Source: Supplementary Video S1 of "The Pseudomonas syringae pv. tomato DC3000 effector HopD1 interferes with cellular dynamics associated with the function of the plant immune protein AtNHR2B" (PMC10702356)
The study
The authors transiently express the plant immune protein AtNHR2B, fused to red fluorescent protein, in leaves of four-week-old Nicotiana benthamiana by Agrobacterium infiltration, with or without HopD1-HA, a type III effector of the bacterium Pseudomonas syringae pv. tomato DC3000. They film the leaves live and track the labelled vesicles.

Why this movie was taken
It is the condition without effector, for comparison with co-expression of HopD1-HA. Red is AtNHR2B-RFP, a protein earlier reported in cytoplasm, chloroplasts and small vesicles of unknown identity. There is a single panel and a single channel: confocal XYT imaging (Leica Stellaris 8) 2 days after infiltration, 120 frames, 1024 × 512 pixels. A 20× magnification is given for related figures. Frame interval and scale are not stated, and no clock or scale bar is visible in the frames supplied.

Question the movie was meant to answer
Where is the AtNHR2B-RFP signal in these leaf cells, and do the labelled vesicles move, and if so how, over the recording?

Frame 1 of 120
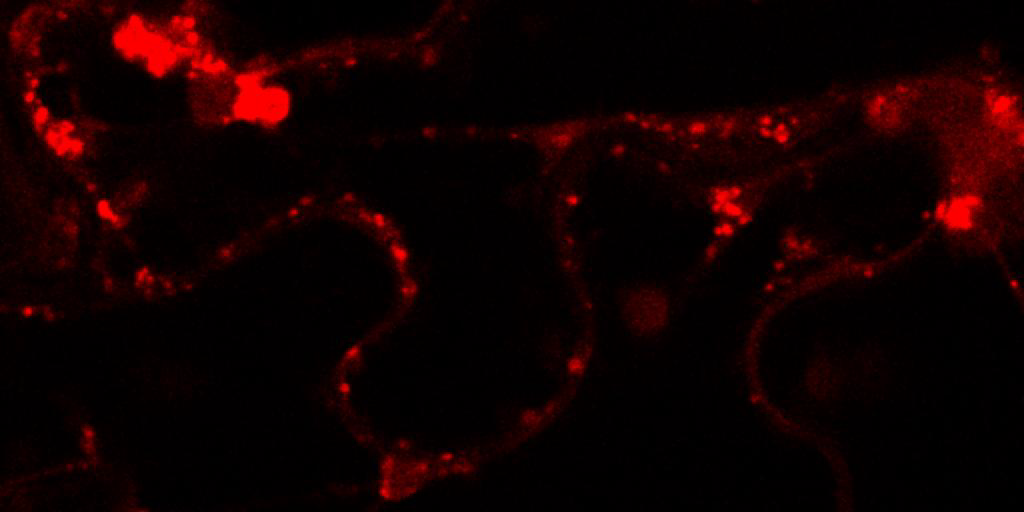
These are leaf epidermal pavement cells of *N. benthamiana*, interlocked along lobed walls, each with a large central vacuole that presses the cytoplasm into a thin layer against the wall. AtNHR2B-RFP outlines that layer as faint winding bands around dark interiors, so the vacuole lumen holds little or no detectable protein. The diffuse signal fits a cytosolic pool, broadest where cytoplasm collects in a thick region at one end of the cell.

A second pool sits in many small puncta strung along the cortical bands, some grouped in clusters; these are the candidate vesicles, though this marker alone cannot name their compartment. The largest, saturated masses are probably tightly packed vesicles or aggregates from overexpression. The fainter round bodies could be chloroplasts, with protein or chlorophyll autofluorescence, or nuclei.

In plant cells generally, myosin XI motors carry organelles along actin bundles, dragging cytosol with them as streaming, and vesicle traffic helps deliver defence material to the wall during immunity. With no effector present, the movie asks how AtNHR2B vesicles behave at baseline, for comparison with HopD1. The cells look intact, with the cytoplasm still spread along their edges, but a single frame cannot show whether the puncta are moving, tethered or drifting.

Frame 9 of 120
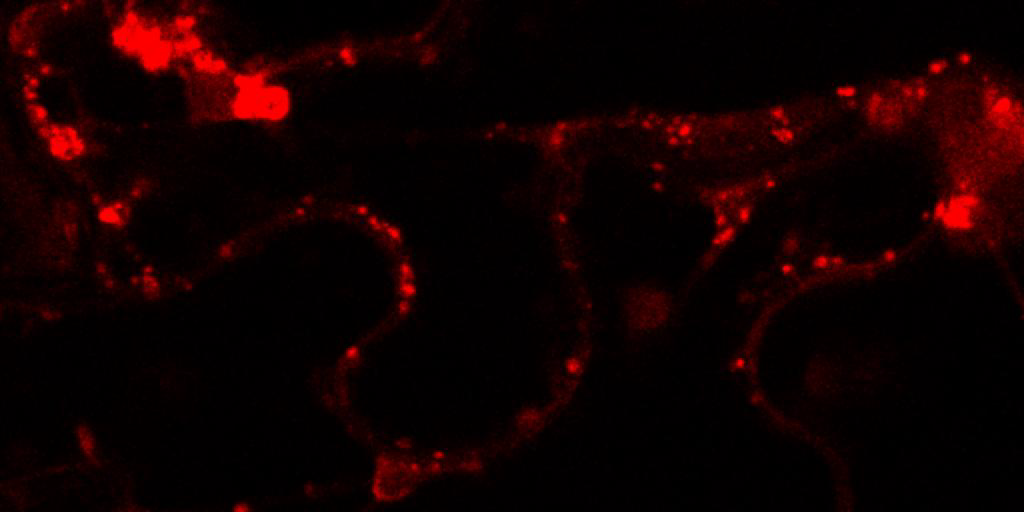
The labelled vesicles are mobile, but not uniformly so. The fastest run along the thin strand beyond the upper-margin junction: one bright punctum moves away from the cytoplasm-rich end in near-equal steps from the first frame, fading as it goes, while others pass through the junction and follow. In the node where cytoplasmic strands meet, movement is slower: a compact cluster loosens over several frames, some puncta spread down one strand, and another creeps out along the other. Beside the curved band, a small group of vesicles rearranges but hardly travels.

Other puncta on the curved cortical bands stay almost in place, as do the saturated masses, so a shift of the leaf cannot explain these movements. Because moving and paused vesicles coexist, simple uniform flow is unlikely. The vesicles probably switch between actin–myosin transport and tethering, although local streaming could carry some, and those that vanish may have left the focal plane.

The stationary masses fit aggregates or anchored clusters. The diffuse AtNHR2B-RFP pool keeps its distribution, with no visible shift between cytosol and vesicles.

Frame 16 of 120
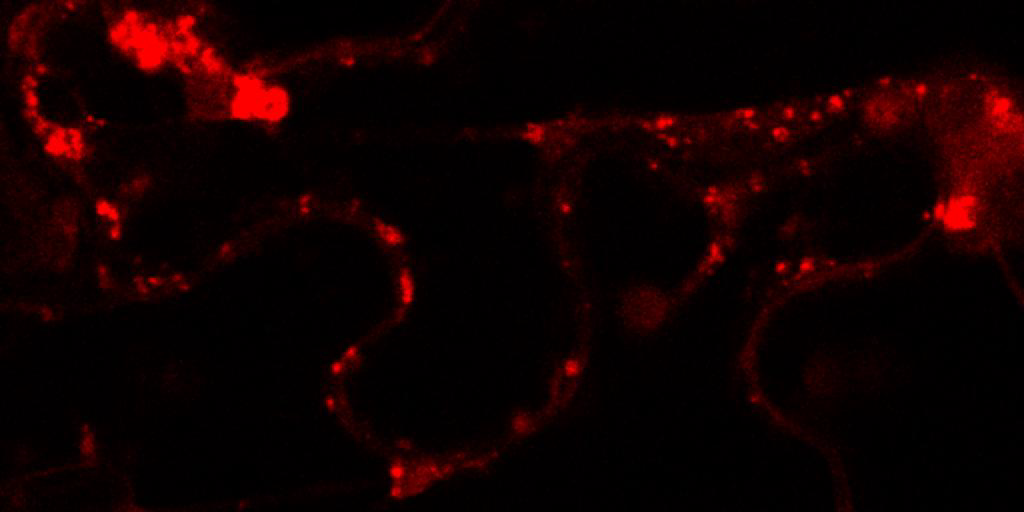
Individual AtNHR2B vesicles now show persistent, directed runs that end in arrest. One enters along a thin strand near the lower cell edge, advances by similar steps in successive frames, then slows and stops at the triangular cytoplasmic junction. Another leaves the cytoplasm-rich end, follows the upper margin and joins a resident cluster, and more vesicles follow the same path.

Their shared path fits a common track, probably an actin bundle with myosin XI, though local streaming could contribute. A larger body with a ring-like signal holds its place while vesicles pass and the cluster beside it spreads, which again argues against bulk flow. The ring hints at protein around a compartment's rim, but tightly grouped puncta could look the same.

The strand below the central node bends and now reaches the faint round body, so the scaffold itself is remodelling. The saturated masses stay put and the cytosolic pool is unchanged.

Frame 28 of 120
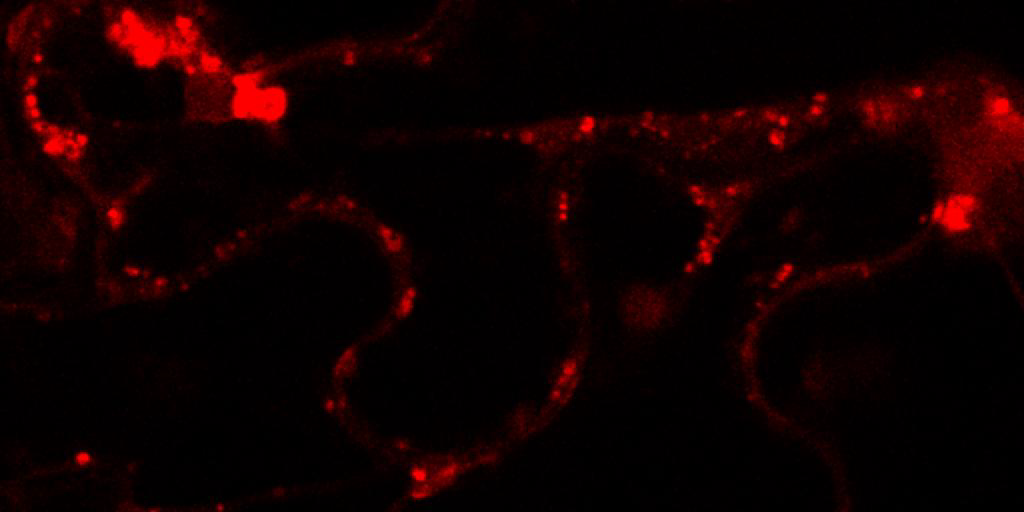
Vesicle traffic in this cell runs in opposing directions at once. A bright AtNHR2B cluster travels along the upper margin away from the cytoplasm-rich end, trailed by smaller puncta, and reaches the next strand junction. Over the same frames, a small vesicle pair moves the opposite way along the edge of the vacuole and merges into the central node. A single bulk flow cannot explain both, so vesicles probably follow separate actin bundles of opposite polarity, or local streams that differ between strands; the movie labels neither actin nor motors.

Vesicles already on the strand below the node regroup, and some edge farther along it. That strand's link to the faint round body fades while the body stays put, so the contact noted earlier was transient or has left the focal plane. The ring-like body and saturated masses remain in place, consistent with tethering or aggregation, and the cytosolic pool shows no clear change.

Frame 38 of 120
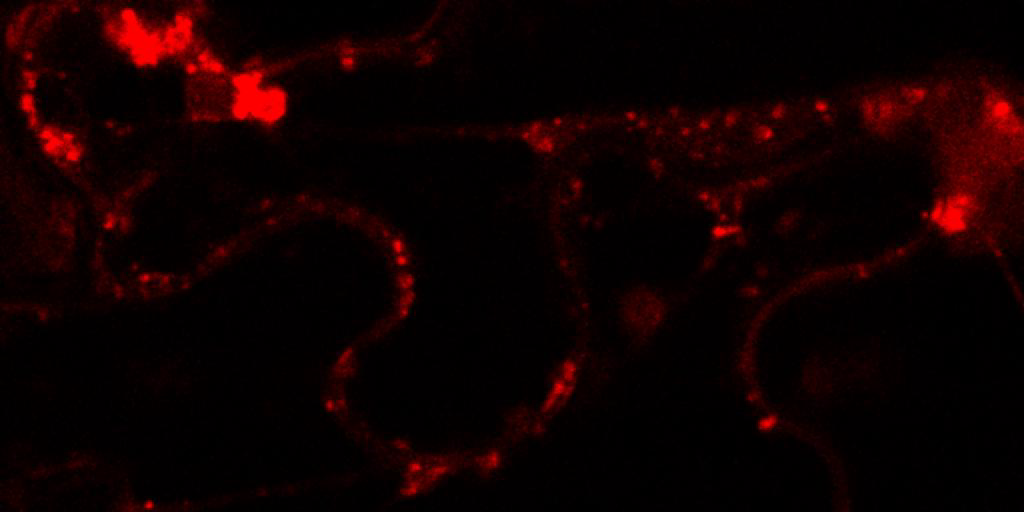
Vesicles that gathered at the strand junction on the upper margin now part company. One leaves along the thin strand beyond, still heading away from the cytoplasm-rich end, and fades as it runs, while its neighbours stay at the junction. Such junctions therefore behave as stopping and sorting points, probably because actin bundles meet there and vesicles differ in motor engagement or tethering.

Below the central node, vesicles string out toward the faint round body and the strand touches it again, then puncta regather near the node as the contact fades. The link is thus recurrent, probably a flexible cytoplasmic strand bending through the focal plane, though this does not show delivery to the body.

Beside the curved cortical band, a cluster opens into a rosette of separate puncta, then compacts and dims, probably leaving focus. Grouped vesicles can therefore mimic a ring. Farther down that band, a bright punctum appears and then stays put; its source is unclear. The saturated masses remain anchored.

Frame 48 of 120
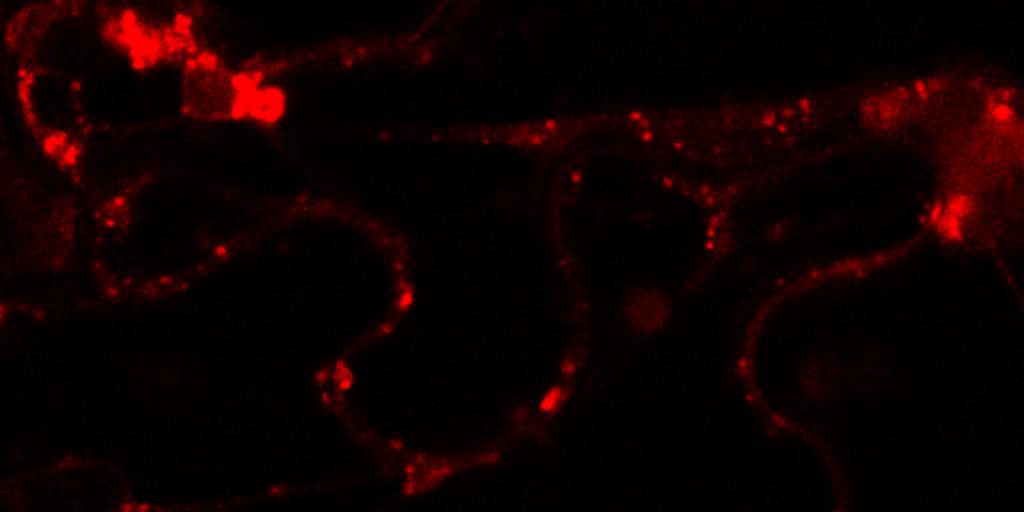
Vesicles at the central node now shuffle back and forth without getting anywhere, while others on the upper margin make net progress. Below the node, the same short strand segment holds a clump, then a single file of puncta, then a clump and a file again, and none clearly travels on to the round body. This fits vesicles sharing one narrow track, probably an actin bundle, with brief motor engagement and partial tethering; bending of the strand could add to the regrouping.

On the upper margin, a cluster dwells, then moves away from the cytoplasm-rich end and loosens into separate puncta. Another vesicle leaves the junction ahead and runs onto the thin strand, which has carried a succession of such runs in the same direction since the first frames, so it is a steady route.

A new rosette opens at the inner bend of the long cortical band, again by spreading of grouped puncta. The punctum I described as staying put on the other curved band soon dims, so it was not lastingly anchored in view. The saturated masses remain fixed.

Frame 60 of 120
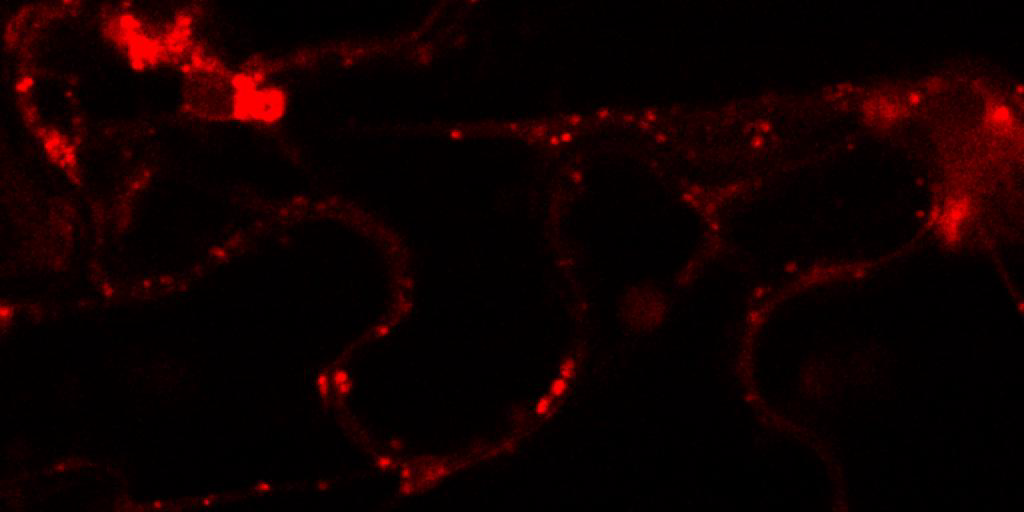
Some AtNHR2B vesicles now make steady, repeated runs on two thin strands, while others on the wider cytoplasm stay parked. A pair leaves the junction on the upper margin and runs away from the cytoplasm-rich end, then a later vesicle follows at a similar pace. Along the lower cell edge, another advances by near-equal steps the opposite way, toward the triangular junction, repeating the earlier route. Even steps and reused paths fit myosin-driven movement on stable actin bundles, though fast streaming within such narrow strands could also carry them.

The bright mass beside the cytoplasm-rich end keeps its place but loses about a third of its brightest area, becoming more irregular, as small puncta line the vacuole edge next to it. It may be loosening or releasing vesicles, or sliding out of focus; the other large mass hardly changes, so bleaching alone is a poor explanation.

On the deep cortical loop, a compact bright body draws out into a short file of separate puncta, so it was probably packed vesicles rather than a solid aggregate.

Vesicles below the central node again compact, thin out and regroup without clear net travel, while their strand bends back toward the round body.

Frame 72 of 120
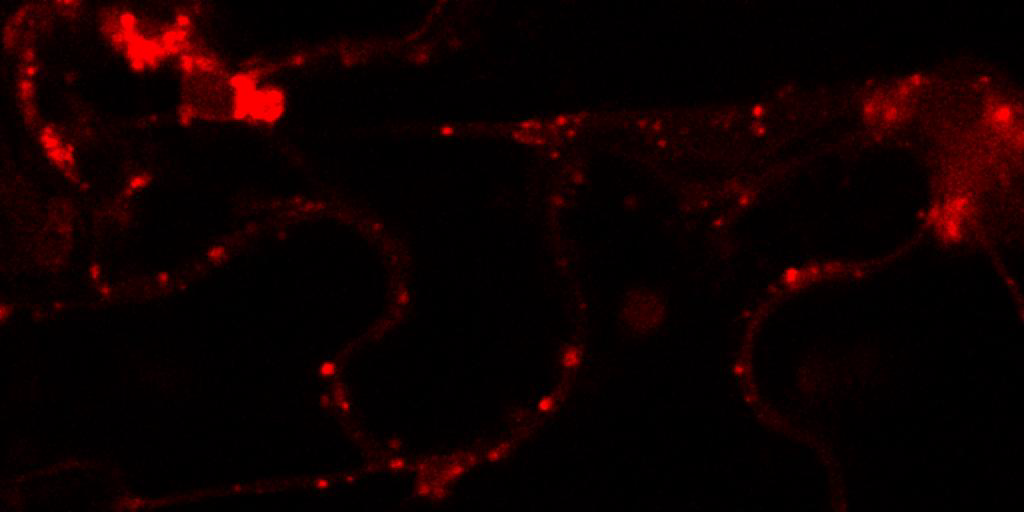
Vesicles now travel along the thin strands in convoy and at a shared pace. Three AtNHR2B puncta leave the junction on the upper margin together and keep roughly their spacing as they run. A fourth lingers there, then follows in near-equal steps. On the lower edge, vesicles heading the opposite way, toward the triangular junction, cover about the same distance per frame. Matched speeds in opposite directions fit one motor class, probably myosin XI, on actin of different orientation, although streaming confined to each strand could do the same. The pause before the fourth run suggests release from a tether or late motor engagement.

The central node comes apart: its puncta string out, regroup into two clusters and thin out, and the lower strand disappears while the round body stays. The strand probably retracted or left focus. On the deep loop, the file separates into two lasting puncta, while a new cluster gathers on the neighbouring curved band, its source unclear. The saturated masses stay fixed.

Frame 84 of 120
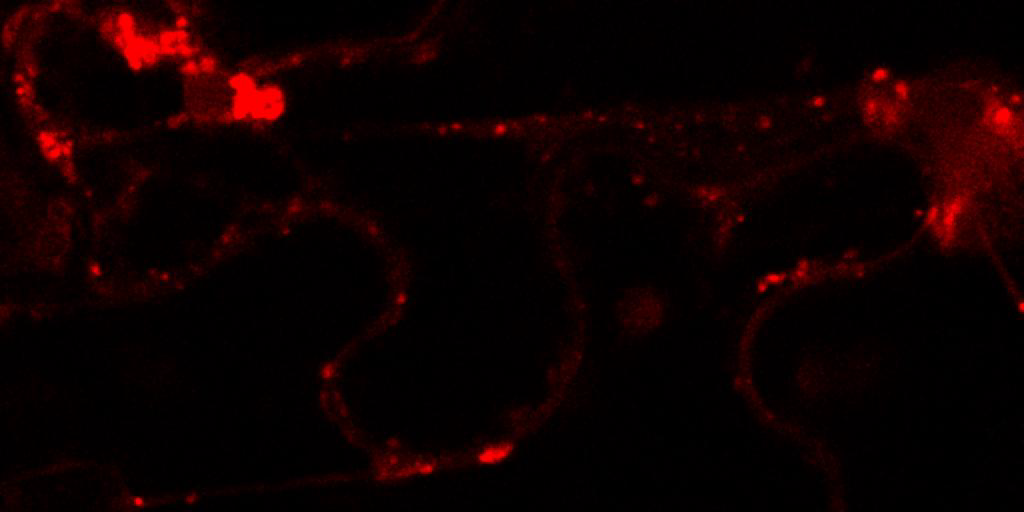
AtNHR2B vesicles are crossing the strand junction without stopping as well as pausing there. One bright vesicle starts well along the upper margin toward the cytoplasm-rich end, runs through the junction at a fairly even pace, slowing only briefly, and continues onto the thin strand. My earlier "stopping point" view was too simple: pausing there is optional, probably depending on motor engagement or tethering.

On the lower strand, a vesicle heading for the triangular junction slows, halts, then backs up over several frames, while a fainter punctum on the same strand keeps going forward. One uniform stream cannot do both; actin of mixed polarity, a motor switch or counterflow within the strand could.

From the triangular junction, a cluster moves a short way up the deep loop, slows, then parks as a dense, elongated group, which suggests transport ending in capture. The two puncta I called lasting on that loop loosen and fade; they may have dispersed or left focus.

Beside the cytoplasm-rich end, the curved-band cluster spreads into a short file that then stays put. The central node regathers without a visible link to the round body. The cytoplasmic sheet above the node has only about half its starting diffuse signal, while the thick end has dimmed far less, so the sheet has probably thinned or left focus.

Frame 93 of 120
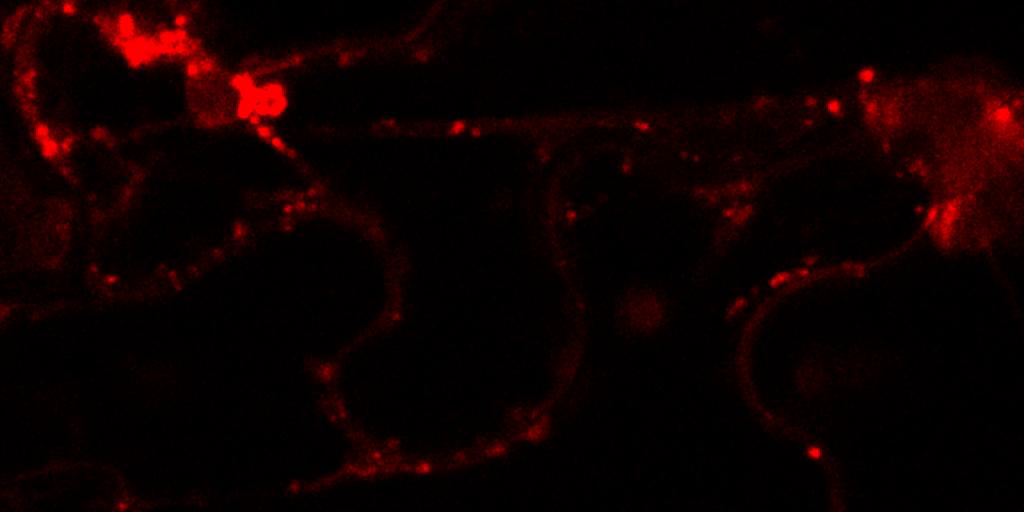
Vesicles parked on the cortical bands now move again, so arrest here is reversible. The dense group on the deep loop creeps farther from the triangular junction, then loosens into separate puncta, so my reading of it as captured was too strong. Beside the cytoplasm-rich end, the file I said stays put also spaces out, and its leading puncta then pull ahead. Both fit loose tethers giving way to intermittent motor pulling, probably by myosin, although slow local streaming could contribute.

The thin strands still carry faster runs. The vesicle that crossed the upper junction speeds up by about half and is lost beside a saturated mass, with a slower group behind it. On the lower edge, the vesicle that had backed up sets off again toward the triangular junction, so its reversal was temporary.

Puncta also appear on the strand next to that saturated mass, lengthening into a file toward the deep loop. The mass may release vesicles or lie beside their route; it does not visibly shrink. Lower on the curved band, a punctum brightens in place, perhaps coming into focus. The central node still shows no link to the round body.

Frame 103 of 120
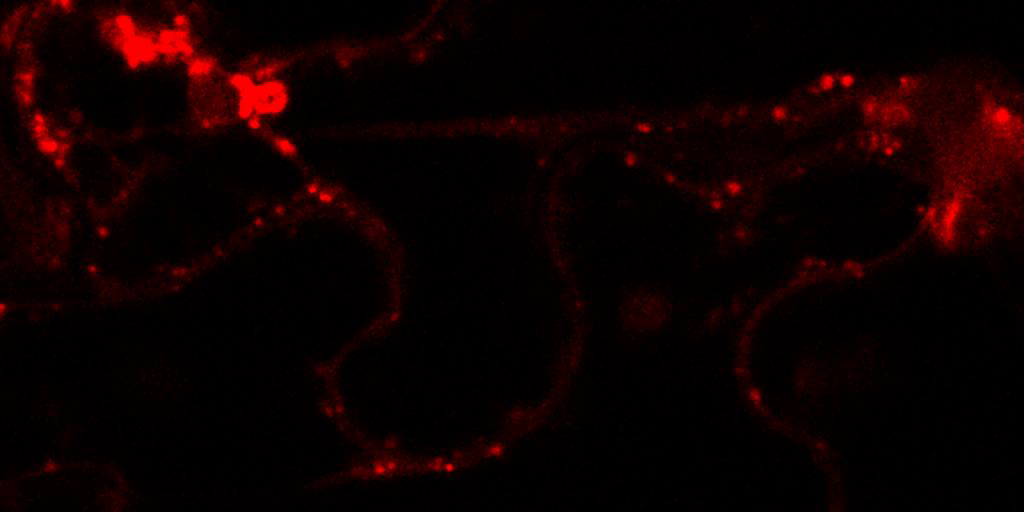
AtNHR2B vesicles now leave the cytoplasm-rich end by several routes, at different paces. On the upper margin, one bright punctum creeps until a second catches it up, then the two move off together, while a vesicle ahead slows and nearly stops. Along the vacuole edge, a compact group moves away from the thick cytoplasm and opens into separate puncta. The file on the nearby curved band empties as leading puncta depart along a faint side strand and fade, leaving two groups parked behind. This supports loose tethering, with vesicles probably released individually to myosin on actin, although the fading could be loss of focus.

On the upper thin strand, the slower group behind the vesicle that crossed the junction keeps together, runs on at a nearly even pace and is also lost near the saturated mass, so the movie does not show whether it joins it. The central node strings out along the strand toward the upper margin, whereas the saturated masses and the faint round body stay fixed. The diffuse cytosolic pool shows no clear change.

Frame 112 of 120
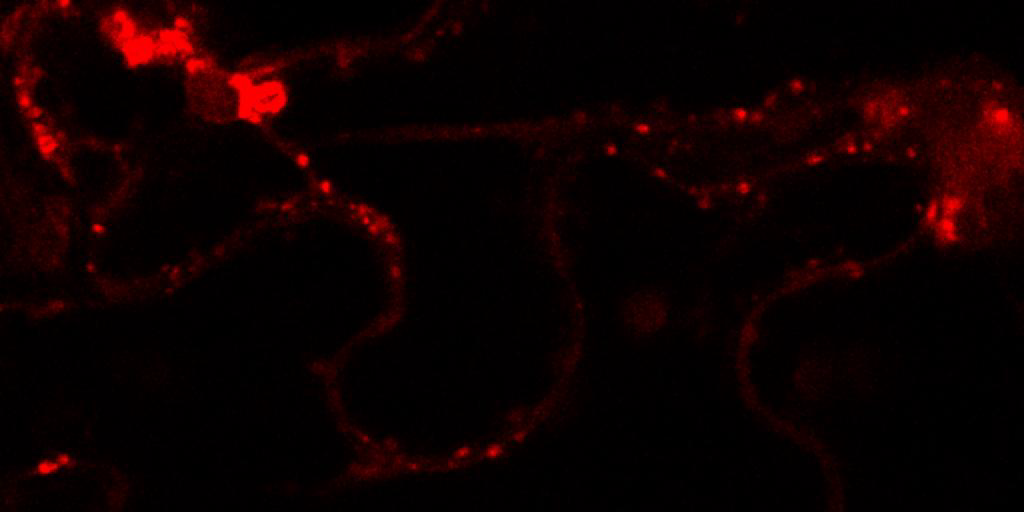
Vesicle departures from the cytoplasm-rich end look staggered. Along the vacuole edge, the compact AtNHR2B cluster first loosens, then its members file out toward the central node, and the leader slows while a straggler stays near the thick cytoplasm. On the upper margin, a slow punctum again creeps until another reaches it, then the bright group moves ahead and pauses. Both fit intermittent motor engagement, probably myosin on actin, with loose tethering, although local streaming could contribute.

On the lower curved band, a punctum that had been parked moves back toward the cytoplasm-rich end and dims, while two groups farther up hardly shift. Uneven behaviour within one band argues against uniform flow.

Beside the saturated mass, clumped puncta linger, then pass around the bend into the deep loop. The mass does not visibly shrink, so its role as their source stays open. At the loop's bottom, vesicles advance toward a punctum that holds its place. A bright pair appears on a separate band, perhaps entering focus.

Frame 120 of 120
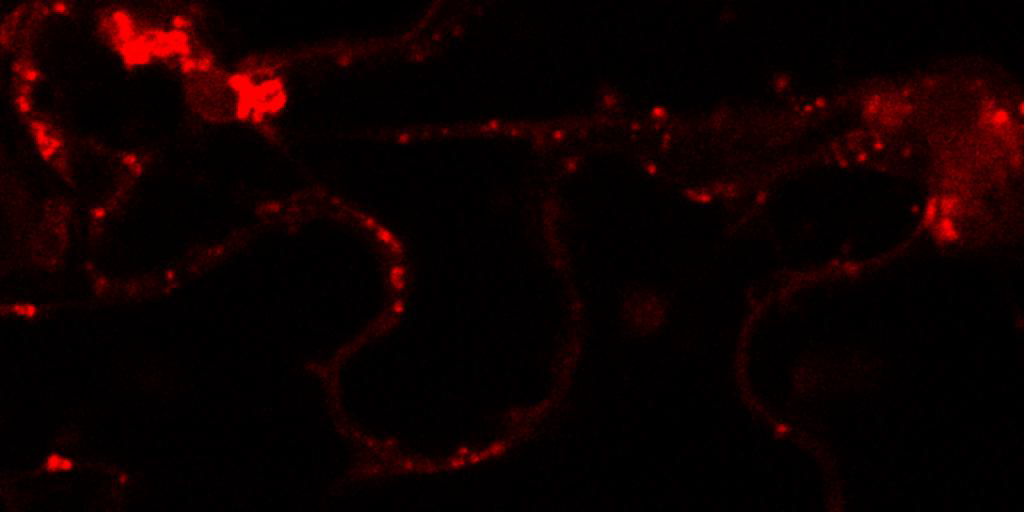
AtNHR2B vesicles keep moving to the last frame, shifting between runs, queueing and pauses. The last puncta on the strand beside the saturated mass close up at the bend, pass into the deep loop and join the slower file there, leaving their strand nearly empty. The mass stays in place and does not visibly shrink, so these frames do not show it supplying vesicles.

On the upper thin strand, a lead vesicle runs away from the cytoplasm-rich end in near-even steps with others behind it. On the margin, a paused punctum sets off in the same direction, and on the separate lower band one leaves a cluster that stays behind. This again fits individual release to myosin on actin, though streaming within strands could contribute.

Without effector, then, AtNHR2B occupies a diffuse pool and vesicles with frequent, directed but interrupted movement. Their compartment identity and motor, and their true speeds, remain undetermined here.

